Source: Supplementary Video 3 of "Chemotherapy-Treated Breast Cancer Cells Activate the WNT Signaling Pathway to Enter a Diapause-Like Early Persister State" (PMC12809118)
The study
The authors treat triple-negative breast cancer cells with chemotherapy (docetaxel or carboplatin) and study WNT signalling in the cells that survive the early days of treatment.

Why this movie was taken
It belongs to a live-imaging set of untreated, docetaxel-treated and carboplatin-treated cultures, used to follow the WNT reporter state of individual cells back and forth in time. Here the human line MDA-MB-231, carrying the stable TOP-GFP reporter (7xTcf-eGFP), is treated with docetaxel, which stabilises microtubules; doses in the study were based on the 72 h IC50. Grey is the transmitted-light image of the cells; green is eGFP, which reports WNT/β-catenin transcriptional activity. Single panel; the full field is 1.75 x 1.29 mm, scale bar 400 µm. The printed clock runs from 0 to 2 days in the usable frames. In the study cells were tracked every 2 h for 60 h; the frame interval of this file is not stated.

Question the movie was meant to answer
During docetaxel treatment, which cells show WNT reporter signal, and does each cell's signal change or stay the same over time?

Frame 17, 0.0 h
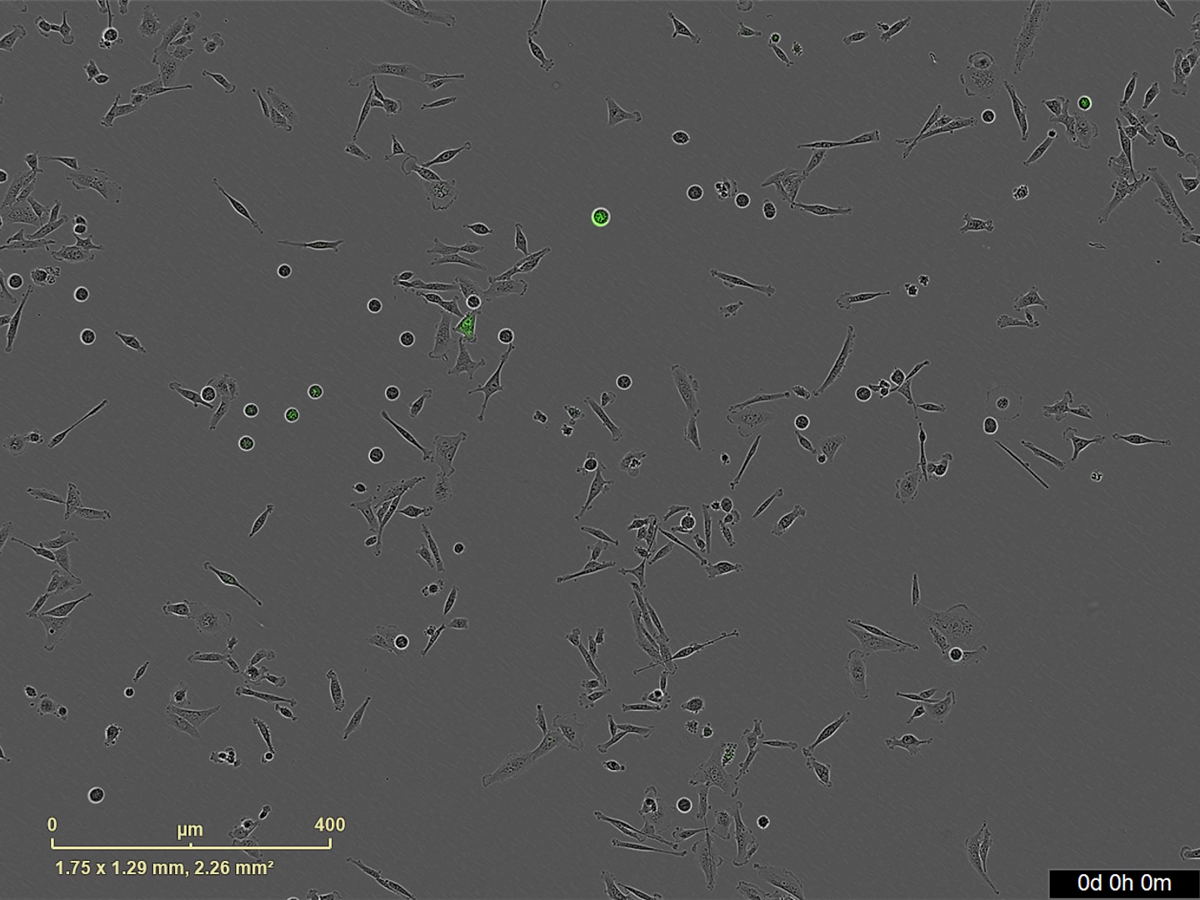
These are MDA-MB-231 cells, a mesenchymal-like triple-negative breast cancer line that normally crawls as single spindles and rounds up to divide. Each carries 7xTcf-eGFP. When WNT signalling spares β-catenin from destruction, it enters the nucleus, binds TCF factors at the reporter's sites and drives eGFP. Because eGFP is typically long-lived, its level lags behind pathway activity, especially when activity falls. Docetaxel stabilises microtubules. High doses hold cells in mitosis, where they die or slip out undivided; low nanomolar doses mainly give multipolar spindles in this line, without a large rise in arrested cells (PMC10602348). The experiment asks whether cells already WNT-active persist, or whether cells switch the reporter on under drug.

At clock zero the culture is sparse, and most cells are still adherent spindles or flattened polygons with no detectable eGFP. A small minority is reporter-positive: one bright round cell, one spread cell within a cluster, and several dimmer cells, mostly round. WNT activity is thus heterogeneous at the outset, and not confined to one cell shape, although rounding thickens a cell and can make the same eGFP look brighter. Many smooth round cells are probably mitotic or loosely attached, and a few shrunken, blebbed ones are probably dying. One frame cannot show whether docetaxel caused either state.

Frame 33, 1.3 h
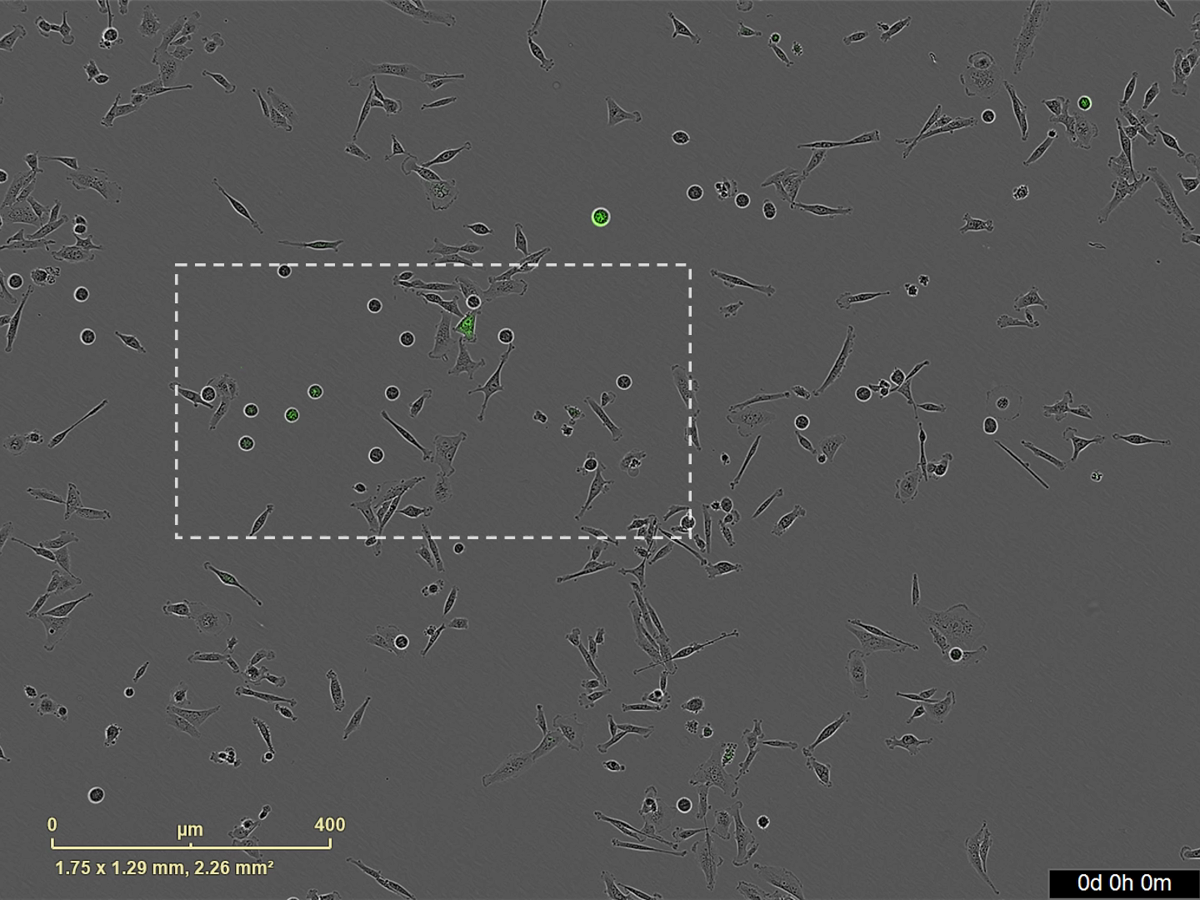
The cells have had no time to change: the printed clock still reads 0d 0h 0m, so this is the starting culture held on screen, not 1.3 h of docetaxel exposure. Every spindle and round cell keeps its exact place and outline, which crawling MDA-MB-231 cells would not do over an hour. The unchanged eGFP therefore says nothing yet about whether WNT activity is stable.

The authors' dashed box now singles out a neighbourhood containing both reporter states: the WNT-active spread cell in its cluster, four dimmer reporter-positive round cells close together, and many reporter-negative spindles and round cells. The brightest round cell lies outside it. This mix offers a useful test, because cells side by side in the same drugged medium begin with different WNT activity. If they are followed from here, newly lit cells would point to induction, while signal confined to the initial positives would point to persistence.

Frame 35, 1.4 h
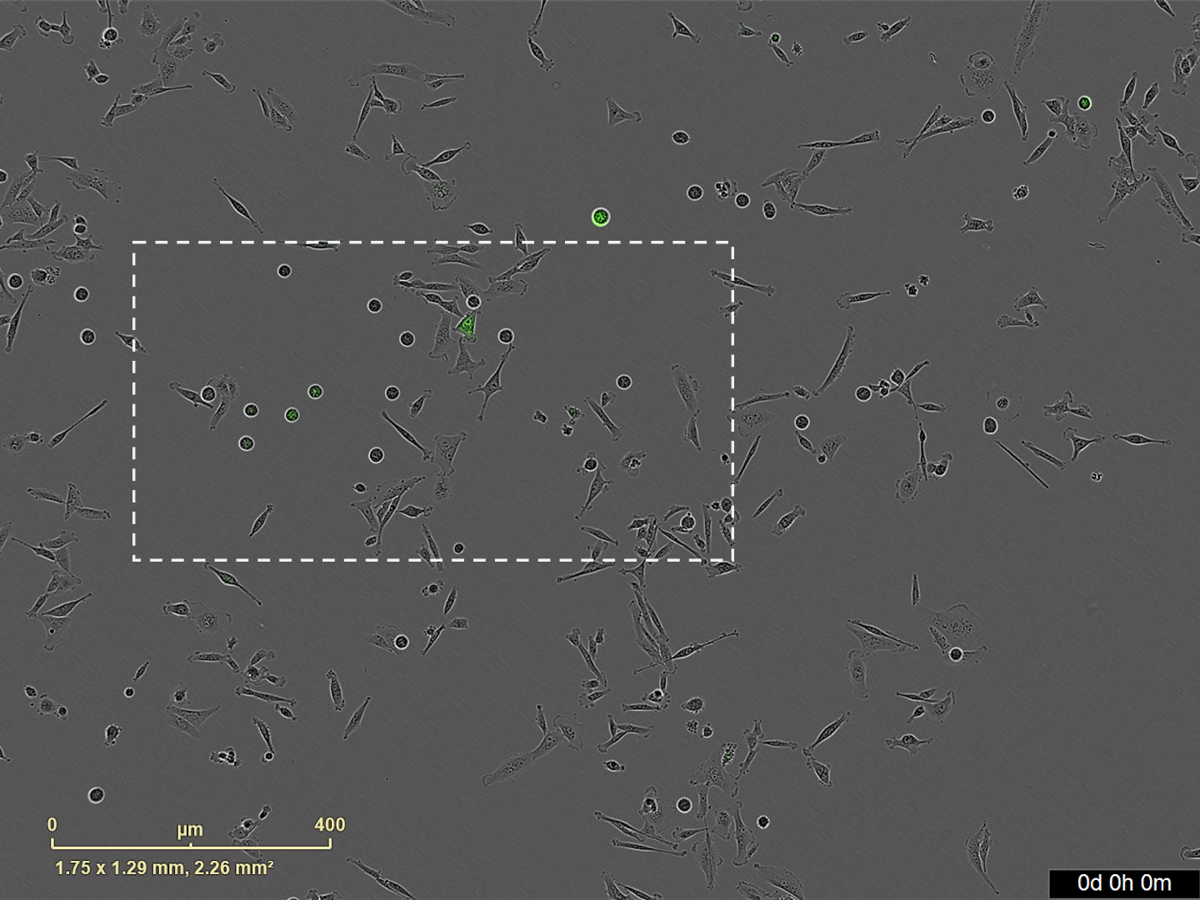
The cells are still in their starting state. The clock remains at 0d 0h 0m, and every spindle, round cell and eGFP signal is unchanged while the authors' outline widens around the same neighbourhood. This interval therefore shows neither a response to docetaxel nor stable WNT activity.

The same starting cells do refine the earlier picture of reporter-positive cells as few and mostly round. Faint eGFP is also visible in a broad, flat cell above the main cluster and in at least one elongated spindle, so WNT activity is probably graded, with a dim tail near the detection limit. A later brightening in such cells could be amplification of existing activity, not a switch from fully off. One shrunken, irregular cell beside similar fragments also carries weak signal. It may be a dying cell retaining eGFP, although autofluorescence, common in dying cells, could contribute, so its signal is weak evidence of current WNT activity.

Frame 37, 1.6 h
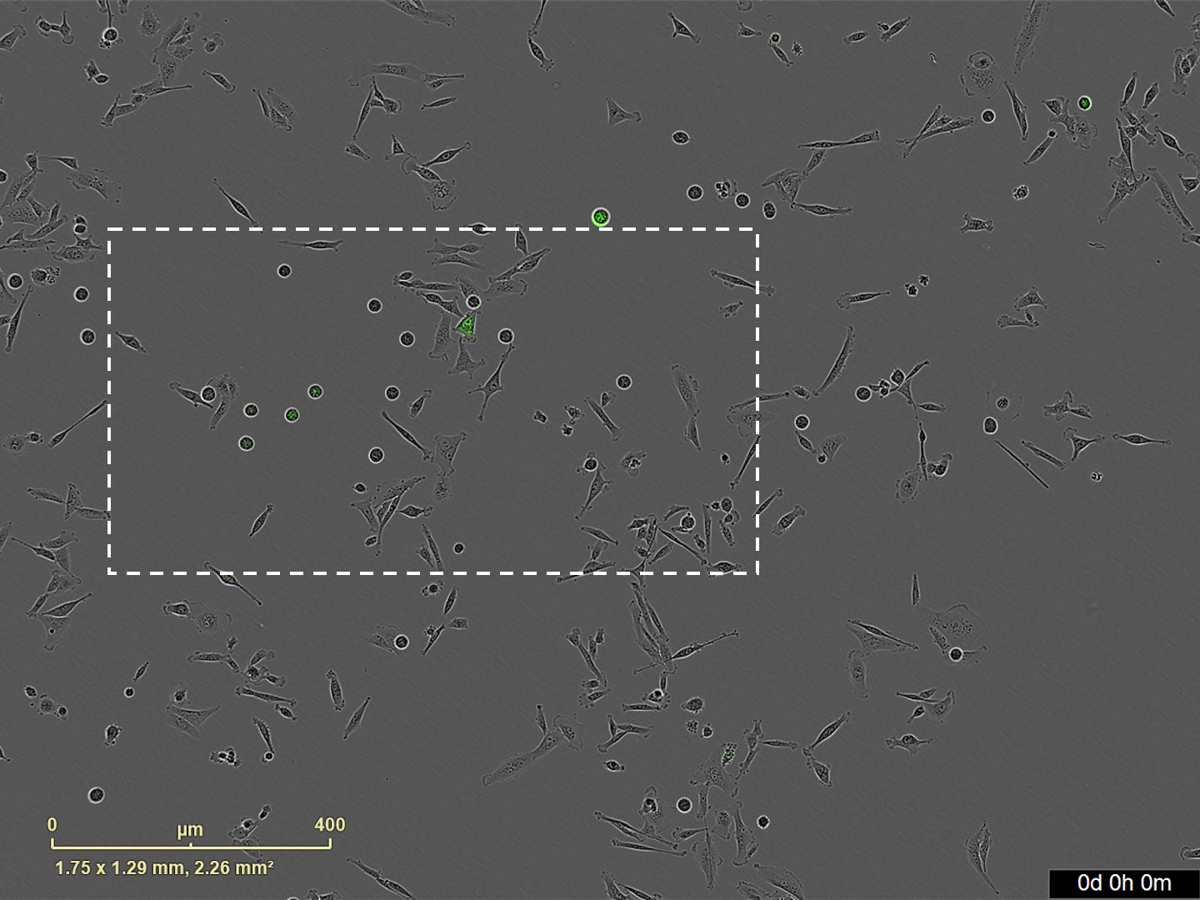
The cells have not moved on from their starting state: the clock still reads 0d 0h 0m, and every outline and eGFP level is unchanged as the authors' box widens. This interval adds no evidence about docetaxel or about the stability of WNT activity.

The held view does sharpen the baseline. Many round cells close to the four reporter-positive ones are just as round yet show no detectable eGFP, so rounding may intensify a signal but does not create one. The bright spread cell likewise touches reporter-negative neighbours, so a WNT ligand shared across the cluster would not by itself explain its state. Cells probably differ in their ability to respond, for example in receptor level or β-catenin turnover, or in how strongly each expresses the integrated reporter. At least two spindles, near the upper and lower edges of the box, carry faint eGFP, which supports a graded baseline that includes crawling-shaped cells.

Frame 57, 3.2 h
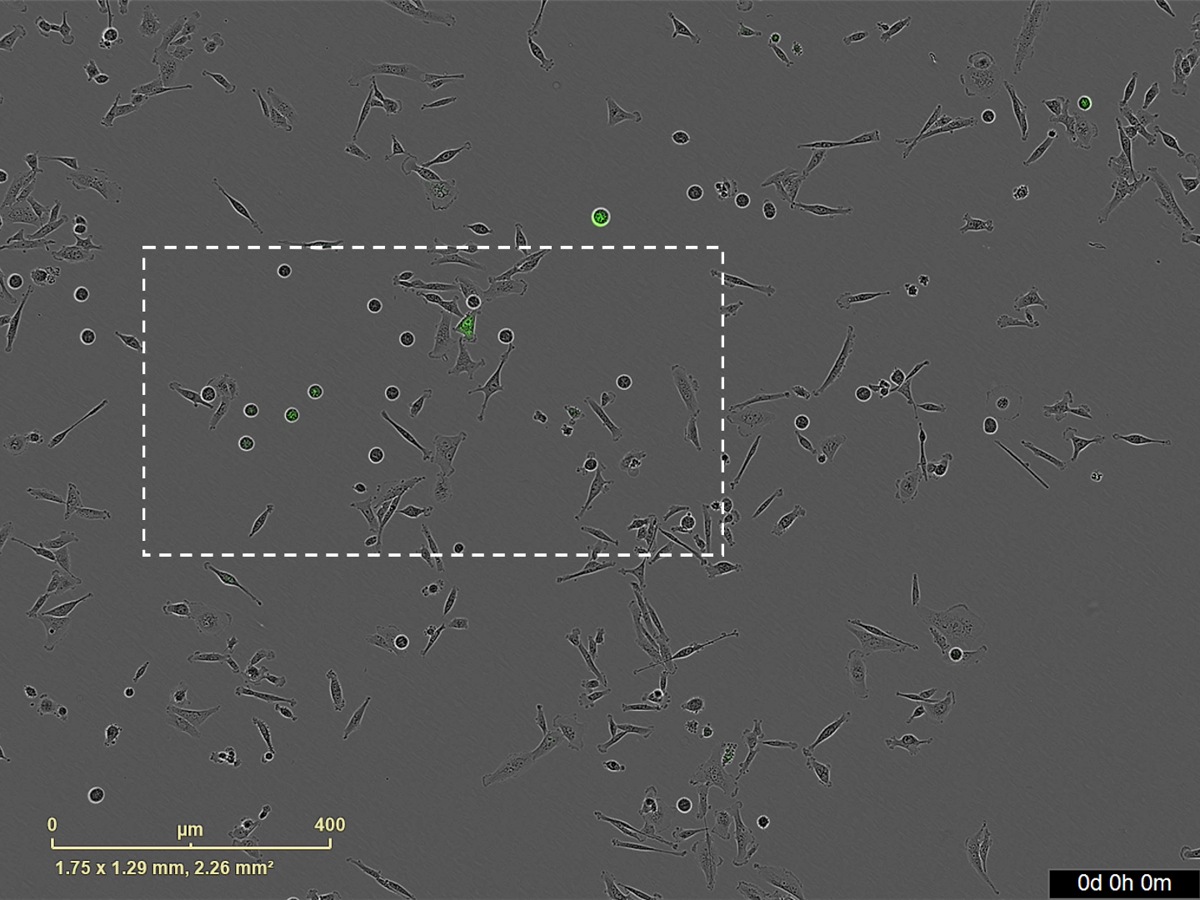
The cells are still in their starting state: the clock reads 0d 0h 0m, and no spindle has crawled, no round cell has spread or divided, and no eGFP level has changed. The stillness says nothing about docetaxel or the stability of WNT activity. Only the authors' outline has moved, now tightening around the bright spread cell and the four positive round cells and leaving the faint lower spindle outside, so the weakest reporter cells may be missed if only this area is followed.

Among those four round neighbours, two carry clearly more eGFP than the other two, although all have similar size and roundness. Cell thickness is therefore unlikely to explain the difference, which probably reflects unequal reporter output or eGFP inherited from earlier WNT activity. Their closeness could mean shared ancestry, but only tracking backward before this moment could show that.

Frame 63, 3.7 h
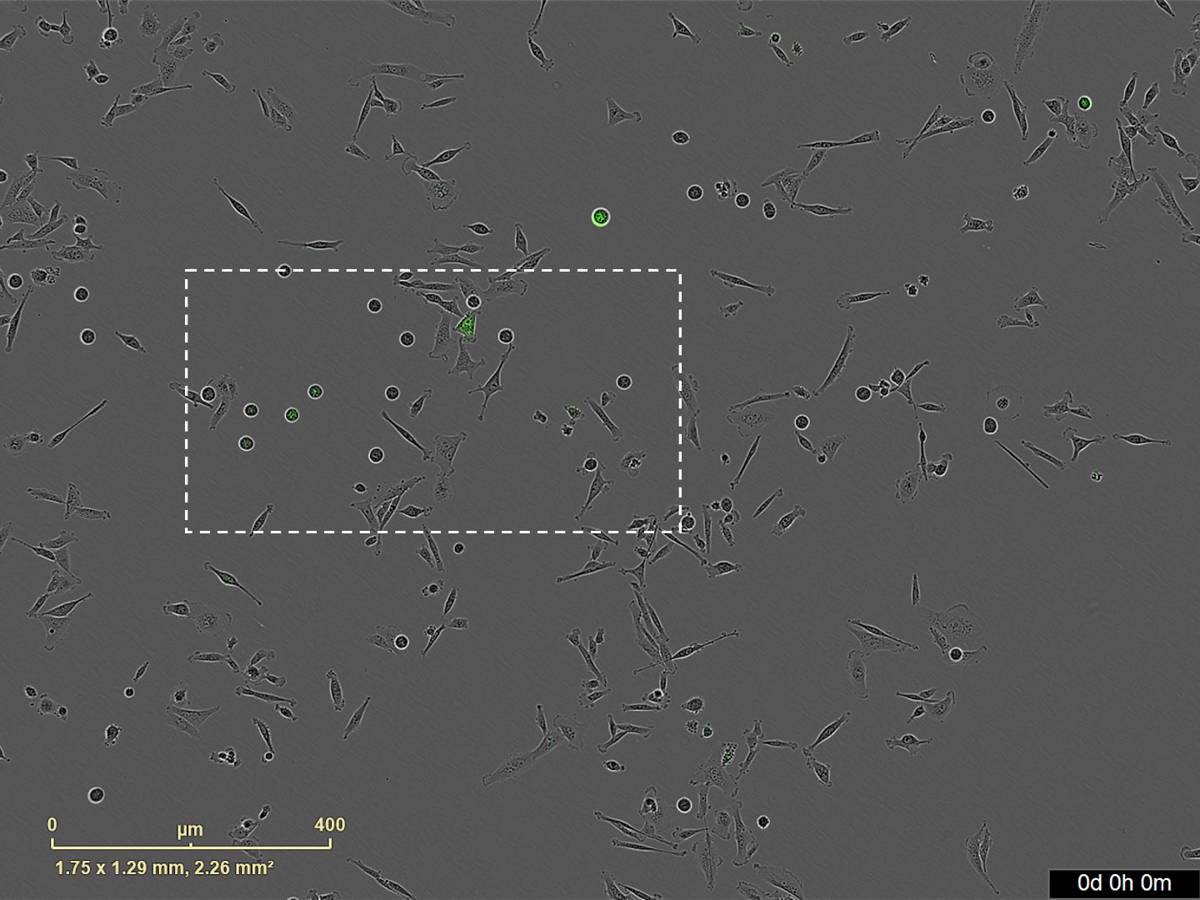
The cells are still in their starting state: the clock reads 0d 0h 0m, and no spindle has crawled, no round cell has divided or spread, and no reporter cell has switched on or off. This interval again says nothing about docetaxel or the stability of WNT activity.

The held view does firm up one baseline point. The four neighbouring round cells keep the same order of eGFP in every copy of this image: the two brighter ones carry roughly three to five times the signal of the two dimmer ones. Since all four are similarly round and similar in size, thickness alone cannot explain the gap, so they probably enter the experiment with different reporter output or different inherited eGFP. Signal near the display threshold is still easily underestimated, so the true ratio may be smaller.

The tightening outline now excludes both faintly positive spindles, while keeping the bright spread cell, the four positive round cells and many negative neighbours. Cells followed there can still test persistence against induction, but they will under-represent weak WNT activity in crawling-shaped cells.

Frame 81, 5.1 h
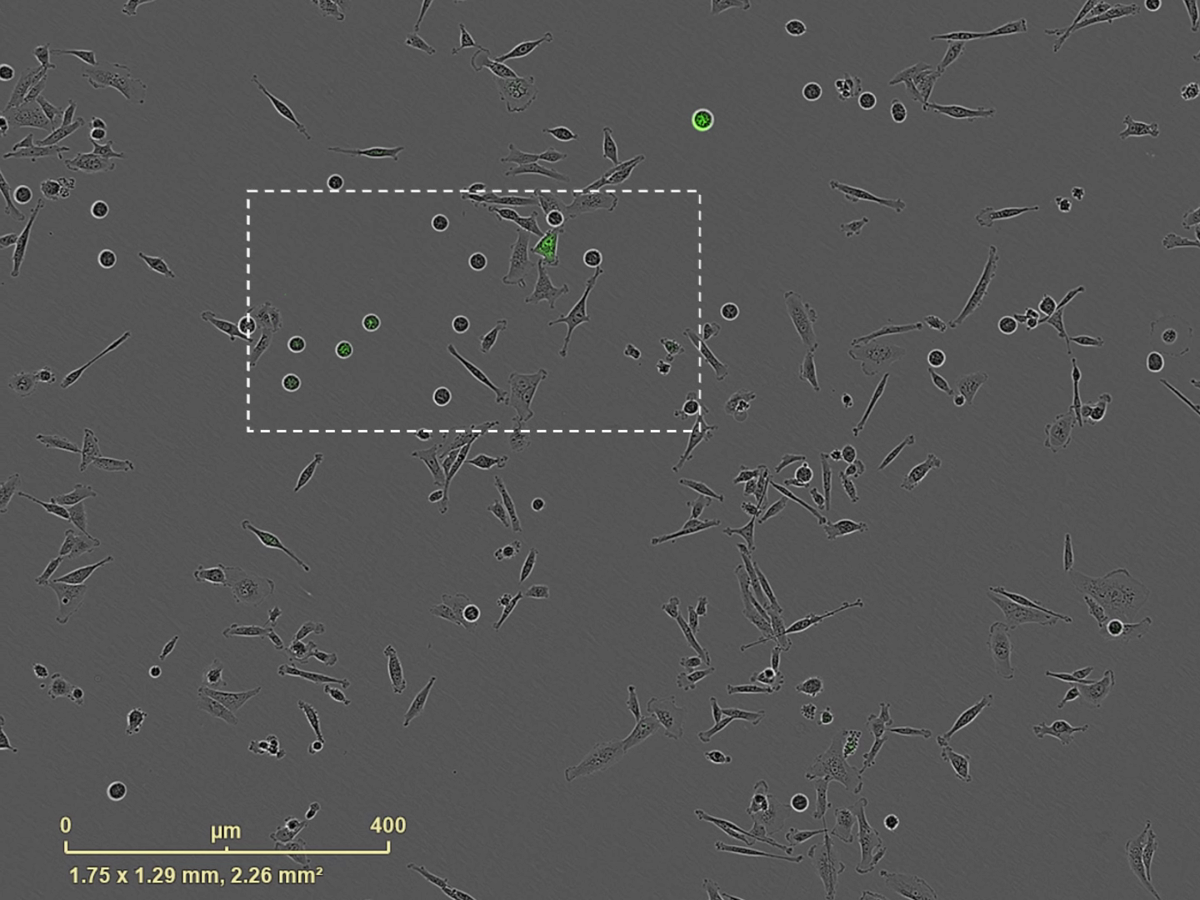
The cells are still in their starting state. The clock reads 0d 0h 0m until the zoom carries it out of view, and the apparent outward movement of every cell is magnification, since the scale bar lengthens in step. No spindle has crawled relative to its neighbours, no round cell has divided or spread, and no cell has gained or lost eGFP beyond flicker, so this interval tells us nothing about docetaxel or the stability of WNT activity.

The authors' outline briefly left out two of the four positive round cells, then took them back in, so the chosen group again holds all four, the bright spread cell and many reporter-negative neighbours. The faint spindle below and the brightest round cell remain outside. The shrunken cell among fragments still shows weak signal inside the box; as a probably dying cell, it should not be counted as a WNT-active survivor unless it is later seen to recover.

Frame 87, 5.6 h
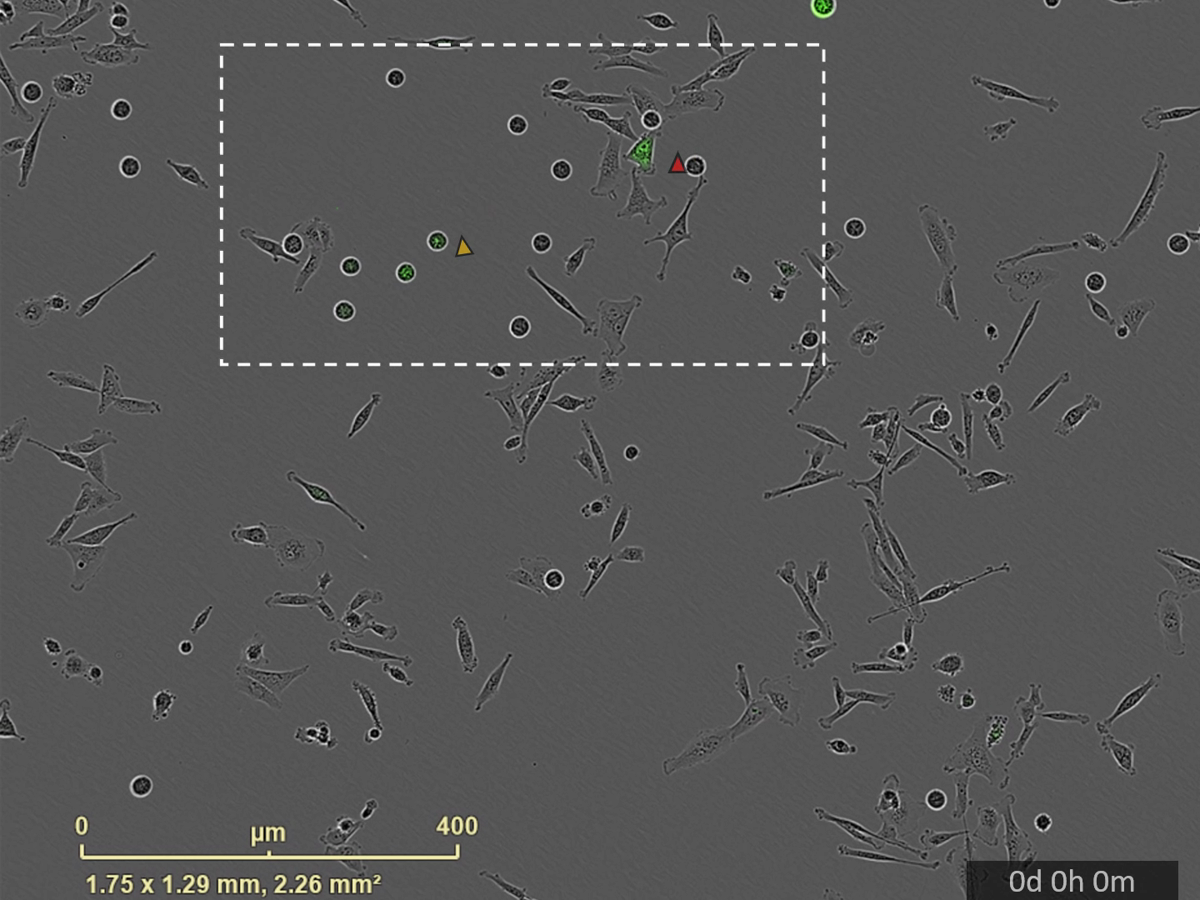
The cells are still in their starting state: the returning clock reads 0d 0h 0m, and their apparent drift is continued magnification. No spindle has crawled relative to its neighbours, no round cell has spread or divided, and eGFP changes only within flicker, so the interval shows neither a docetaxel response nor stable WNT activity.

Two arrowheads now appear near WNT-active cells, one by the bright spread cell and one by the uppermost of the four positive round cells. Their exact targets are uncertain, because the cells are still shifting past them and a reporter-negative round cell lies right beside the first.

If those positive cells are the targets, they make a useful pair. The spread cell is flat and probably in interphase, whereas the round one is either mitotic or loosely attached. Since docetaxel acts mainly through mitosis, they may meet the drug at different stages, so any difference in their fate or eGFP could reflect cell-cycle position as well as WNT state.

